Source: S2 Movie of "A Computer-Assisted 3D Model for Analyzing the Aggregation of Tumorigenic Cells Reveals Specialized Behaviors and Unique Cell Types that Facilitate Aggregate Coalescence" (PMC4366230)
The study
The authors embed tumorigenic and non-tumorigenic human cells in a clear 3D Matrigel matrix, image them for days to weeks by transmitted-light DIC optical sectioning, and use J3D-DIAS 4.1 software to reconstruct and motion-analyze cells and aggregates in 3D over time.

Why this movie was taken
It shows a tumorigenic line, MoVi10 (described as derived from a breast tumor), for comparison with a non-tumorigenic line in a separate movie. No drug or antibody treatment is mentioned. It is a single panel of computer-generated surfaces, not raw microscopy: pale lavender solids are reconstructed aggregates, with shading only and no fluorescent marker. A white perspective grid lies beneath them; its spacing is not given. In general, the study took 150 sections 10 µm apart every 30 min, over a field of about 446 by 335 µm and 1.5 mm deep; the settings and frame interval for this movie are not stated. No clock or scale bar is printed. Objects can enter or leave at the edges of the field.

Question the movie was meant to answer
How do the number, size, shape and position of the aggregates behave over time in the gel?

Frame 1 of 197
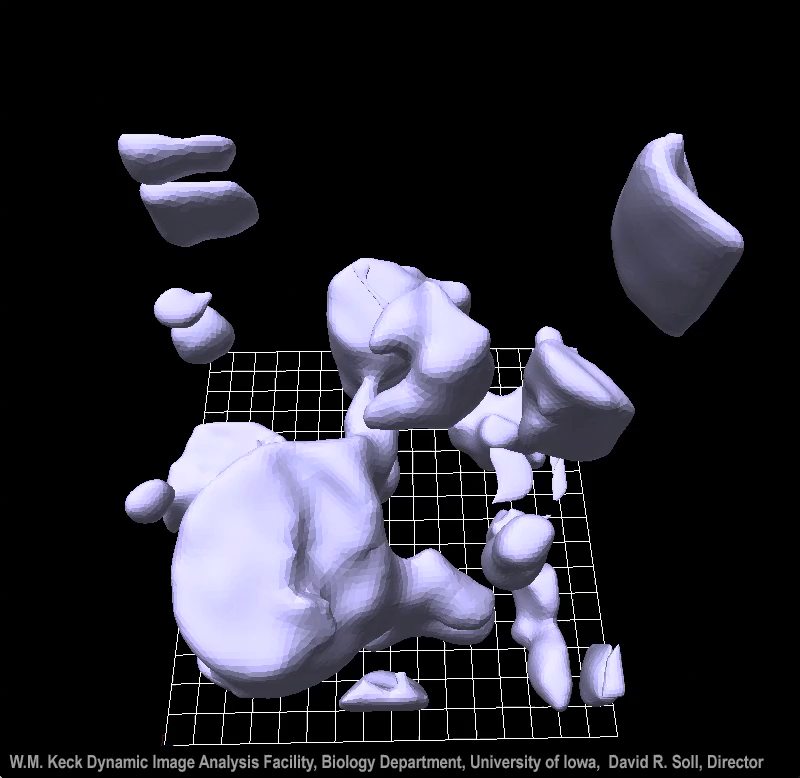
MoVi10 cells, derived from a breast tumor, are growing as multicellular aggregates suspended in Matrigel, a basement-membrane gel rich in laminin and collagen IV. In such gels, epithelial tumor cells generally hold to each other through cadherin-type junctions and grip the matrix through integrins. Aggregates can enlarge by division or by taking in neighbours, and cells can pull on or crawl through the gel between them. The reconstruction shows only outer surfaces, so single-cell behaviour, division and adhesion molecules must be inferred. The movie asks whether these tumorigenic aggregates stay as separate, slowly growing islands or move together and merge, which would lower their number faster than growth alone could explain.

The population is already well past the single-cell stage and very uneven. One large, deeply creased aggregate dominates the foreground, a second lobed mass lies beyond it, and perhaps a dozen or more smaller bodies are scattered at different depths. The creases and lobes probably mark incompletely blended sub-aggregates, though uneven growth could produce them too. The large mass also has a thick arm reaching toward smaller neighbours, and a narrow column lies between the two big masses, possibly a cellular bridge, although perspective overlap could mimic contact. Flat-sided bodies at the periphery are probably aggregates cut off by the field boundary, so their true sizes are unknown.

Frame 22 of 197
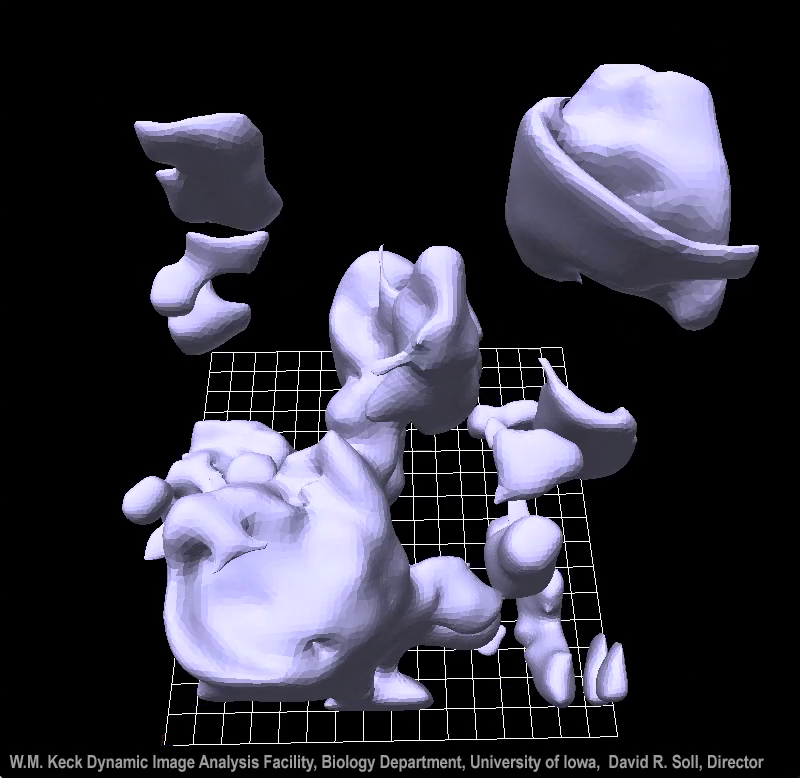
The MoVi10 aggregates are joining up as well as enlarging, although not all at the same pace. The small body at the foot of the dominant mass first gains a thin neck to it, which then thickens into a broad leg. This stepwise thickening suggests coalescence, probably with cells crossing the gap, adhering and pulling the tissues together. The column between the two big masses also looks stouter, supporting a cellular bridge, though overlap remains possible.

The far peripheral aggregate expands steadily into a bulky, folded mass. Because it borders the field, tissue moving in from outside could contribute as much as division, which alone would be unlikely to enlarge it so much if the interval is short. The opposite peripheral body switches between one plate and two separate slabs within a frame or two, which is too fast and too reversible to be tissue splitting. Such jumps probably come from surface fitting, so only contacts that last are good evidence of joining.

The dominant mass lost its deep central crease early, and other pits came and went, so creases are less reliable marks of sub-aggregates than I suggested. Its arm barely advanced, but it touched the oval body beyond it for a frame at a time near frame 18, a first contact that did not hold. The smaller neighbours largely kept their positions.

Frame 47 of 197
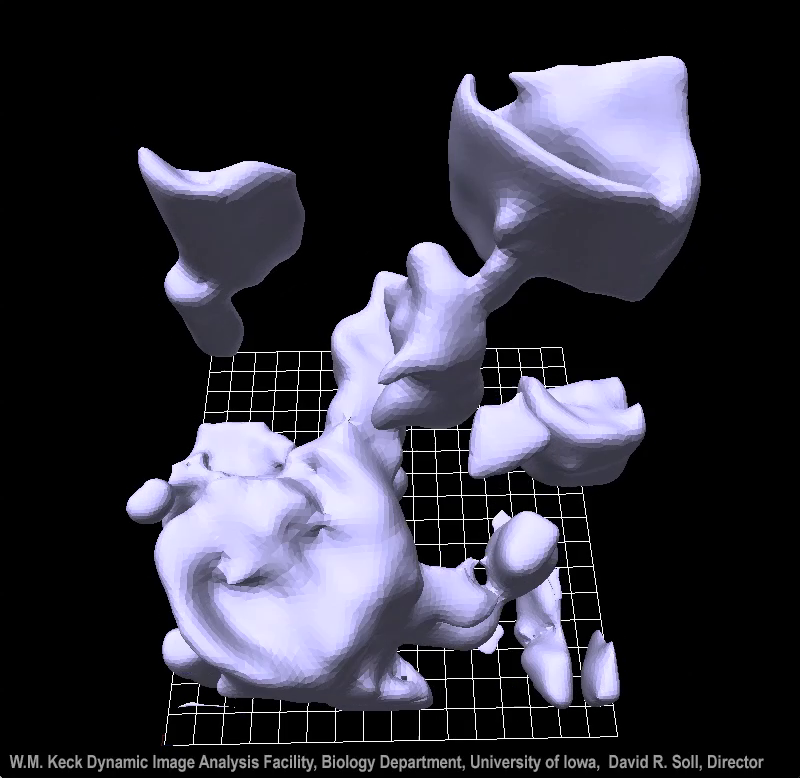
The MoVi10 aggregates are now reaching across longer gaps, so coalescence is spreading beyond the dominant mass. The far peripheral aggregate stops its obvious enlargement and shifts toward the second lobed mass, and a bridge appears between them at frame 41. It is missing at frame 43, returns as a thin neck at 44 and is stouter by 47. Cells probably streamed across the gap, adhered and began pulling, but a link this new and already once interrupted cannot yet be called a join, and the surface-fitting could also fuse bodies that are merely close. A second spur on the same flank appears beside the bridge without touching anything, so not every protrusion leads to a contact.

On the opposite side, the small bodies below the other peripheral aggregate merge with each other, touch it by a thread that lapses, then attach from about frame 32. That link persists and broadens, which makes it the firmer case of fusion. The dominant mass's arm again touches its oval neighbour through thin strands, another contact that is lost and remade between frames. The dominant mass itself shows little clear net growth, so the falling number of aggregates here reflects joining more than division.

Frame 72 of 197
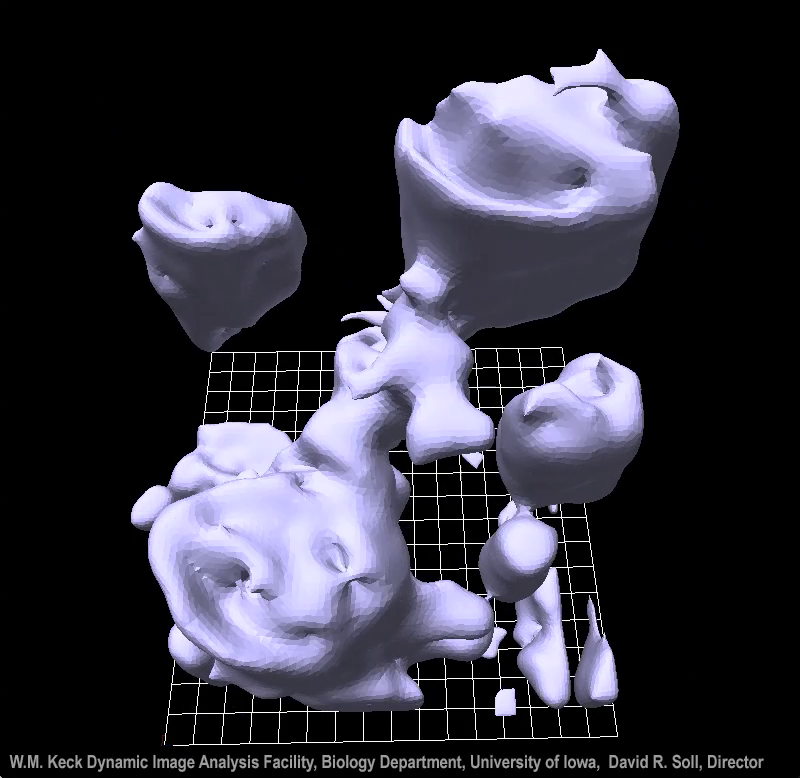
The MoVi10 aggregates are now consolidating into one connected tissue, and their contacts prove reversible before they hold. The new far bridge vanishes at frame 48. The peripheral aggregate then sinks toward the lobed mass, touches its upper knob near frame 58, and from about 61 keeps a broadening junction, as expected if adhesion is reinforced and cells pull the bodies together.

The lobed mass also captures the small wedge-shaped body beside the right-hand aggregate. A thread reaches it at frame 65 and is a broad neck by 70, and the wedge is drawn toward the lobed mass as a gap opens between it and the right-hand aggregate. A thread that thickens and then shortens the distance fits a cable of cells that contracts, the mechanism described for breast-tumor lines in this gel (PMC5338862), although single cells cannot be seen here. The column to the dominant mass thickens into a clear, continuous trunk, strengthening the bridge reading.

The opposite peripheral aggregate loses its hanging lobes and becomes a compact wedge, probably by drawing them in. The right-hand aggregate fills out from a shallow cup into a rounded body. The dominant arm's strands to its oval neighbour come and go, and that mass still shows little clear growth.

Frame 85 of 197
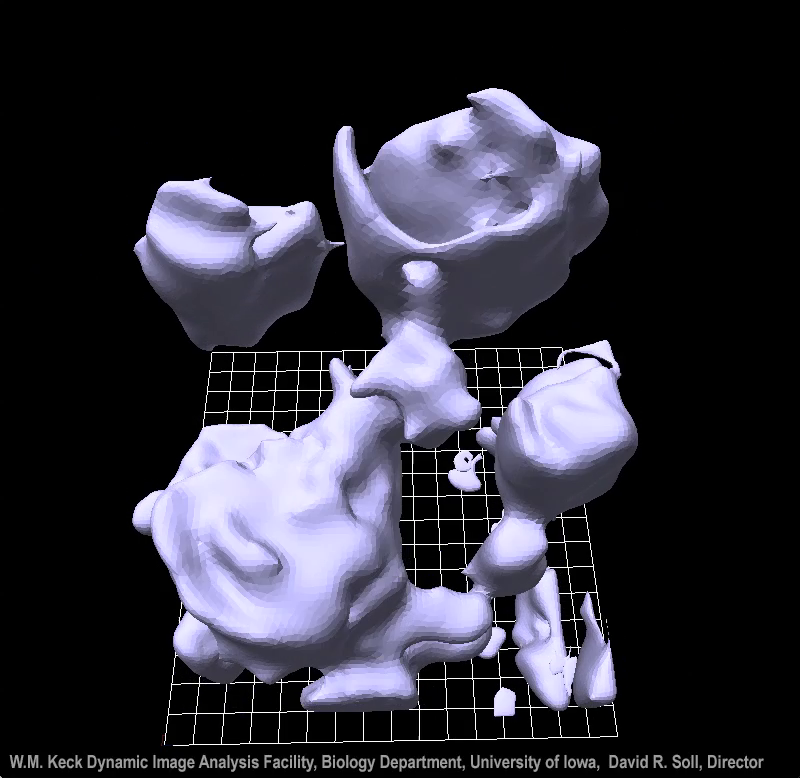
The MoVi10 aggregates are now drawing together as whole bodies. The far peripheral aggregate moves steadily inward and closes most of its gap to the opposite peripheral aggregate, which broadens toward it and finally extends a fine spike. Cells pulling through the gel or along existing bridges probably drive this, although tissue entering or leaving at the field edge could mimic part of it. Its changing bowl-like top should not be read as a lumen, because it may reflect incomplete surface fitting.

The right-hand aggregate and the oval body below it replace their wispy contacts with a solid neck, a clear new fusion. The oval also points a spike at the dominant mass's arm, renewing that tentative contact.

The lobed mass keeps its junction with the far aggregate and takes in the wedge-shaped body it had reached: the neck between them disappears and the wedge shrinks to a blunt corner of the mass, away from the right-hand aggregate. This is a completed small fusion, in which the smaller body is pulled into the larger. Small new bodies appear in the space left between them. The dominant mass broadens at the base of its trunk, probably through tissue redistribution, but overlap now obscures the trunk's upper connection.

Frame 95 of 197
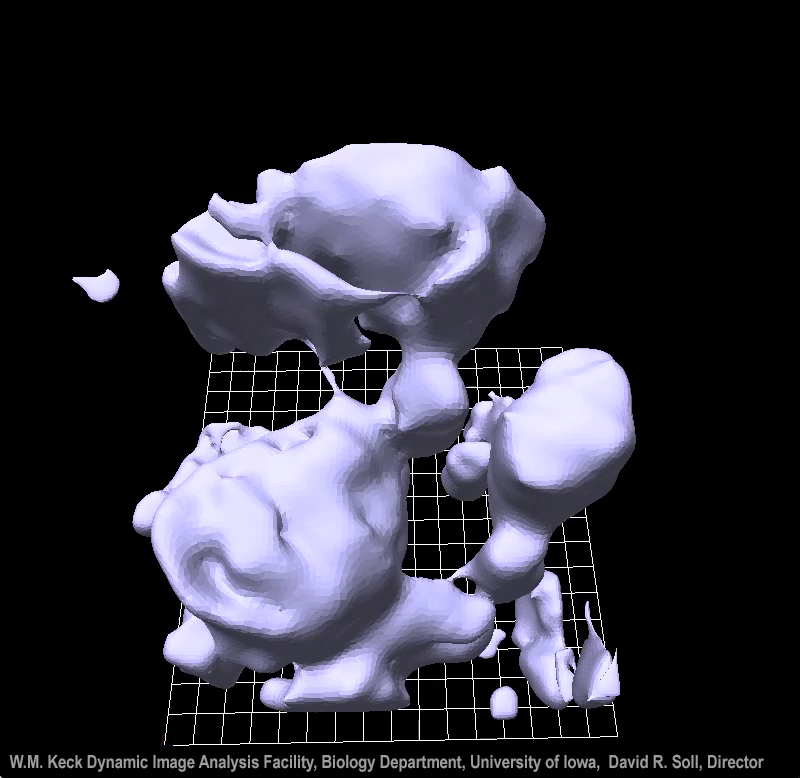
The MoVi10 aggregates are now fusing at the largest scale: the two upper peripheral aggregates become one mass. The fine spike between them thickens within about two frames into a broad bridge, and both bodies then shift toward each other, the far one more, until only a seam marks the join. This order suggests cells crossed first, adhered, and then pulled the tissues together. The bowl's rim opens and reseals as its floor changes, so the hollow still should not be read as a lumen.

The lobed mass rounds up while its neck to the far aggregate becomes a solid column, and its base now blends with the dominant mass's shoulder, strengthening the case for a continuous bridge despite the overlap. A fine strand newly tethers the dominant mass to the fused tissue above, and the arm and the oval renew their intermittent link. The small ring-like body beside the right-hand aggregate enlarges and is drawn against it.

A strand from the lobed mass toward the right-hand aggregate comes and goes. An isolated body outside the fused mass is present at frame 95 but absent from the frames just before it. A similar one flashed up near frame 80, so it is probably a small edge body that is only sometimes reconstructed rather than newly shed cells.

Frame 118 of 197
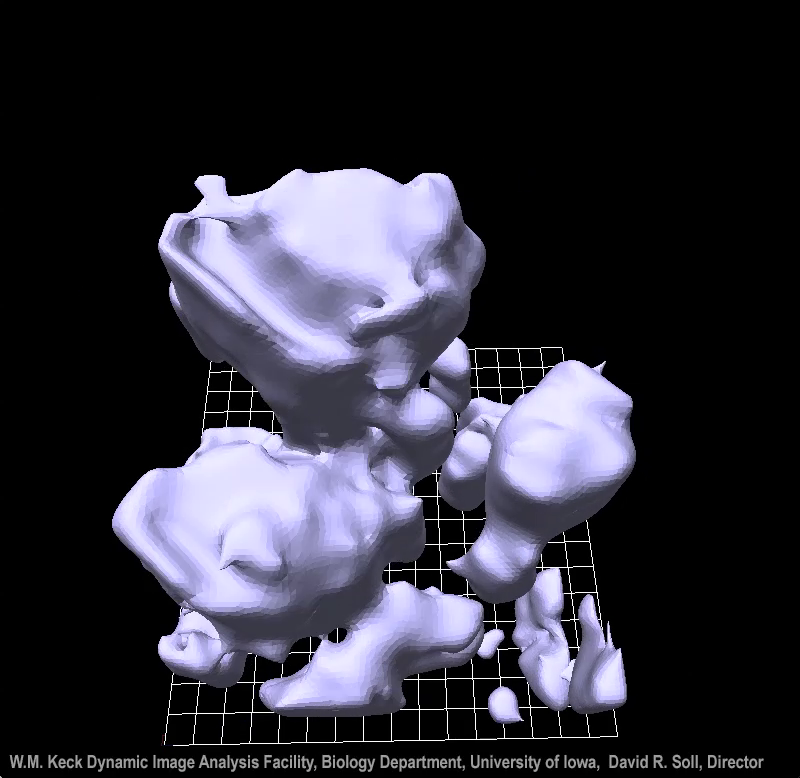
The MoVi10 aggregates are now pulling the fused upper tissue and the dominant mass into one body. The fine strand between them thickens into a column, broadens and merges alongside the lobed mass, turning two separate supports into one stout trunk. The upper tissue then narrows and settles over this trunk while its hollow largely fills in. This sequence fits cells moving along a first tether, reinforcing adhesion and contracting the tissue. The filling also weighs against a stable lumen, though incomplete surface fitting still affects the rim and floor.

The dominant mass flattens and its underside draws up, leaving a gap above its foot and arm, which now look nearly detached. Tension toward the trunk probably thinned this older connection, so consolidation in one place may strain contacts elsewhere.

The arm's tether to the oval is lost again, and a bridge from the lobed mass to the right-hand aggregate forms briefly but does not hold. A small body emerging behind the trunk may be a newcomer or previously hidden.

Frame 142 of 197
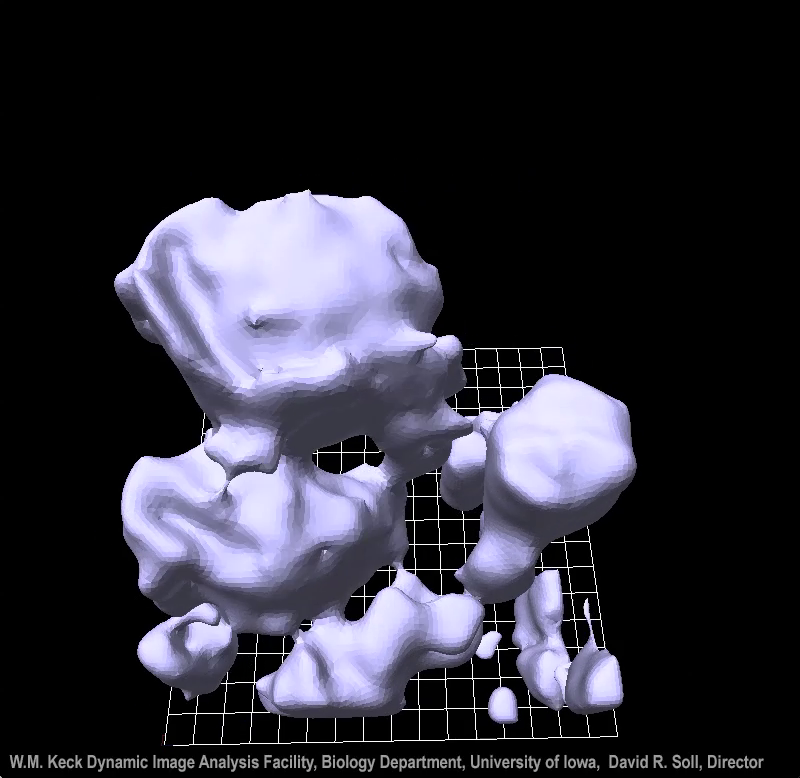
The MoVi10 aggregates are remodelling their connections while staying linked. The trunk I described as one stout support does not last: a gap opens beside the lobed mass, and the central connection to the dominant mass thins to strands. A column then rebuilds nearer the field edge, but ends as a lobe with only a narrow contact. Cells probably withdraw from or are pulled out of one junction while others reinforce a neighbouring one, although surface fitting could exaggerate these switches.

The fused upper tissue settles lower and its hollow fills into a nearly convex top, further weakening any lumen reading. Cortical tension and cell rearrangement probably drive this rounding, also seen in the right-hand aggregate. The lobed mass repeatedly reaches toward that aggregate's small companion and now points a spike at it, a contact still unproven.

The dominant mass becomes more compact. Its foot and arm broadly rejoin it, then thin again to narrow contacts, so the earlier near-detachment was reversible.

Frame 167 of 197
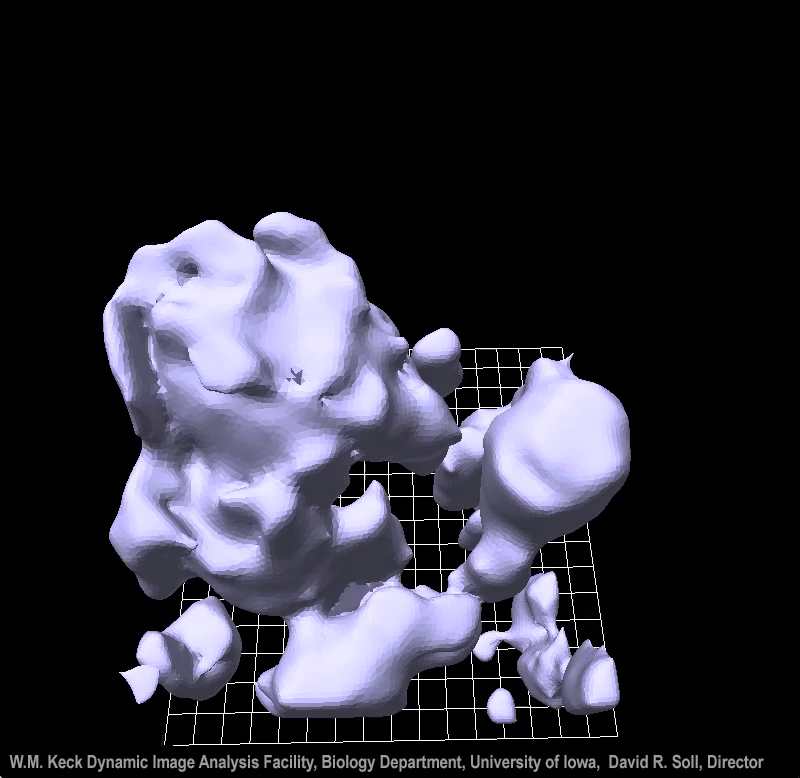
The MoVi10 aggregates are now merging the fused upper tissue and the dominant mass into one continuous body. The lobe near the field edge, left with only a narrow contact, drapes onto the dominant mass, broadens and blends in early in the interval, and the join then holds. The upper tissue narrows and sinks over it, taking in the lobed mass as part of its flank. Cells probably spread across the junction, reinforced adhesion and contracted the tissue.

The other support gives way: the lobed mass's link to the dominant shoulder thins to strands and parts, leaving an upturned horn, as if tissue tore or withdrew under tension. The foot and arm keep a neck to the dominant mass that firms up later in the interval, and from about frame 160 a second, finer contact forms on and off beneath the horn, so load seems to shift between junctions.

The upper surface later turns knobbly, so the smooth rounding I described was not a settled state; rearranging cells or uneven surface fitting could explain this. The oval regains strands to the dominant arm that are present in most later frames, the longest-lived contact between those two so far. A small body near the arm tip tethers to its neighbour only in scattered frames, and the lobed mass's spike still lacks proven contact with the right-hand companion.

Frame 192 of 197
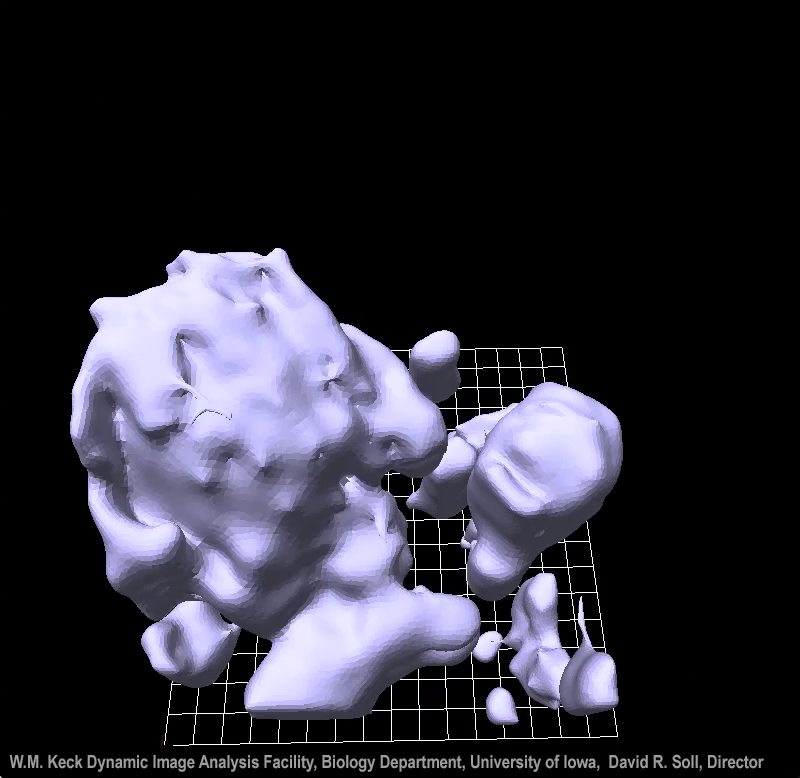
The MoVi10 aggregates are now blending internally: the waist between the fused upper tissue and the dominant mass largely disappears, leaving one lower, rounder body. Cells probably exchange neighbours across the old junction while surface tension and contractility reduce exposed area. Fine spikes and pits keep changing, so they are poor evidence of individual invading cells.

The foot and arm pass through another reversal. A gap above them opens and closes repeatedly, partly isolating the upturned horn, which rounds into a lobe; at about frame 184 the tissues rejoin broadly and stay joined, and the lobe regains contact with the main body. This supports renewed adhesion after local failure, though surface fitting may sharpen both steps.

The right-hand aggregate draws in the oval, whose tip withdraws from the dominant mass's arm after about frame 182, leaving only passing strands. The foreground body near the field edge hardly moves, and the main mass spreads toward it, but fusion is unproven. A small satellite beside it is present in some frames and absent in the next, so it is probably an edge fragment caught intermittently rather than tissue shed or absorbed. The tether among the smaller bodies flickers in the same way and shows no stable join.

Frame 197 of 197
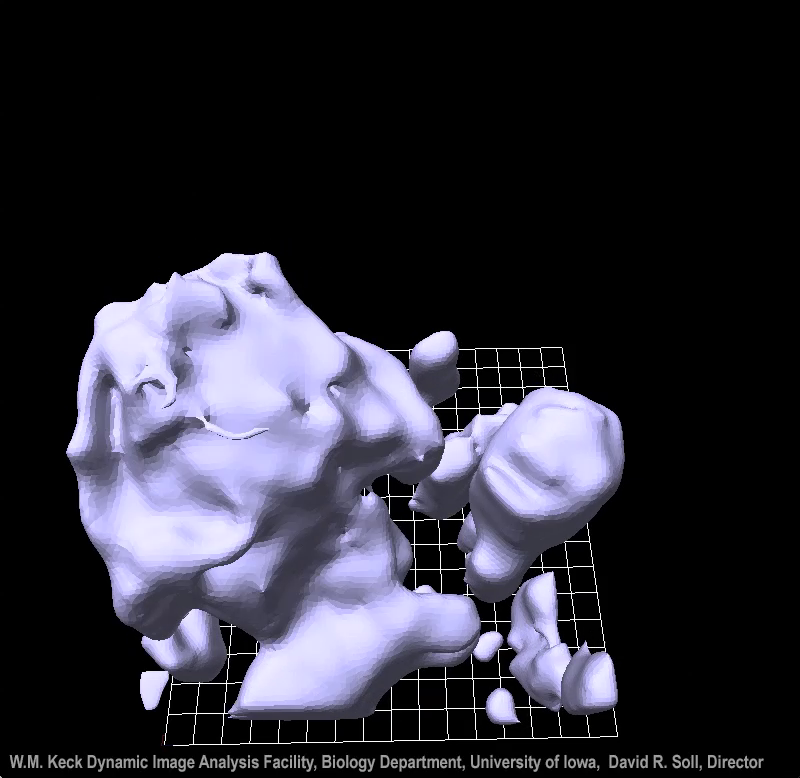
The MoVi10 main mass is still blending its parts. A knob on its front lengthens downward over several frames, then disappears into a broad overhanging fold that becomes continuous with the lobe on the field-edge side. Cells probably advanced as a group and spread over the old crease, adhering to the tissue there, though the final join is abrupt enough that surface fitting may exaggerate it.

That fold now overhangs the foreground body, so overlap still leaves their fusion unproven. The small satellite beside that body shows again in the last two frames, as it has on and off before, so it need not be a new arrival. The horn-derived lobe's contact with the main body opens and partly closes, so the regained link I described was not secure. The foot stays broadly attached.

The right-hand aggregate keeps the oval, which still throws brief strands to the dominant arm, and the smallest bodies barely move. By the end, the large aggregates have largely coalesced into one dominant mass, with unequal islands remaining. Joining explains this better than growth alone, but division cannot be measured from these surfaces.

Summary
MoVi10 aggregates in Matrigel gathered from scattered bodies into one dominant mass. The likely mechanism, inferred because the surfaces hide single cells, is that cells cross a gap, adhere to the next aggregate and pull the tissues together. Other work on breast-tumor lines in this gel describes facilitator and probe cells forming multicellular cables that contract and pull smaller aggregates into larger ones, starting at about 170 hours for MoVi-10 (PMC5338862). Times here are frame numbers, since the interval is not stated. At frame 1 the aggregates were numerous and unequal. A first bridge from the expanding far peripheral aggregate to the lobed mass came and went (frames 41 to 48); a lasting junction held from about frame 61. The lobed mass also captured a small wedge-shaped body at frame 65 and had absorbed it by 85. Between frames 85 and 95 the two upper peripheral aggregates bridged and fused. A fine tether from this fused tissue to the dominant mass thickened into a trunk by frame 118, but thinned to strands by 142. A junction nearer the field edge took over and had broadened by 167. The waist largely disappeared by 192, leaving one folded mass at 197. Separately, the right-hand aggregate took in the oval. Several small islands persisted.

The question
The movie answers this partly. Number: the large separate bodies fell to one dominant mass plus the right-hand aggregate and small islands (frames 1, 95, 197); fragments that flicker at the edges should not be counted as births or losses. Size: the combined outline grew by about a third up to frames 60 to 70, much of it from the far aggregate at the field edge, then fell by about 15% as bodies merged and sank. Overlap and perspective prevent reading this as volume, but the largest mass clearly gained mainly by joining. Shape: bridges and spikes changed continually, while the main mass became more compact but stayed irregular (frames 167, 197). Position: the upper tissues converged and settled onto the dominant mass (frames 72, 95, 167), while small low bodies hardly moved. In the companion movie of non-tumorigenic MCF-10A, covering 72 to 168 hours, the aggregates keep their places and no such gathering occurs. That contrast supports a link to tumorigenic lines, but one movie of each line, perhaps at different culture ages, cannot establish it.

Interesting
1. Fine tethers preceded broad junctions and convergence (frames 65 to 85 and 85 to 118), but others broke, and the arm and oval touched repeatedly from frame 18 without fusing. Cells may use tethers as tracks, with survival depending on adhesion or load. I am fairly confident of the sequence, less of the cause, and contacts lasting one frame may be surface fitting. Check the raw DIC sections, label membranes and cadherins, cut tethers by laser, and block beta-1 integrin, which prevented coalescence in a related line (PMC5338862).

2. One support failed as another strengthened (frames 118 to 167), and the foot and arm thinned and rejoined. Tension may be redistributed among junctions. Confidence is moderate, because surface fitting can sharpen breaks. Map gel strain with embedded beads and inhibit myosin II.

3. The upper tissues sank and converged while small bodies near the grid barely moved (frames 1, 72, 197). Size, depth, anchorage or gravity could explain this. MCF-10A aggregates at all heights stayed in place, which argues against passive sinking alone, though gels and aggregate sizes may differ. Perspective may exaggerate the contrast. Track centroids against gel beads, invert the culture, and place size-matched aggregates at different depths.

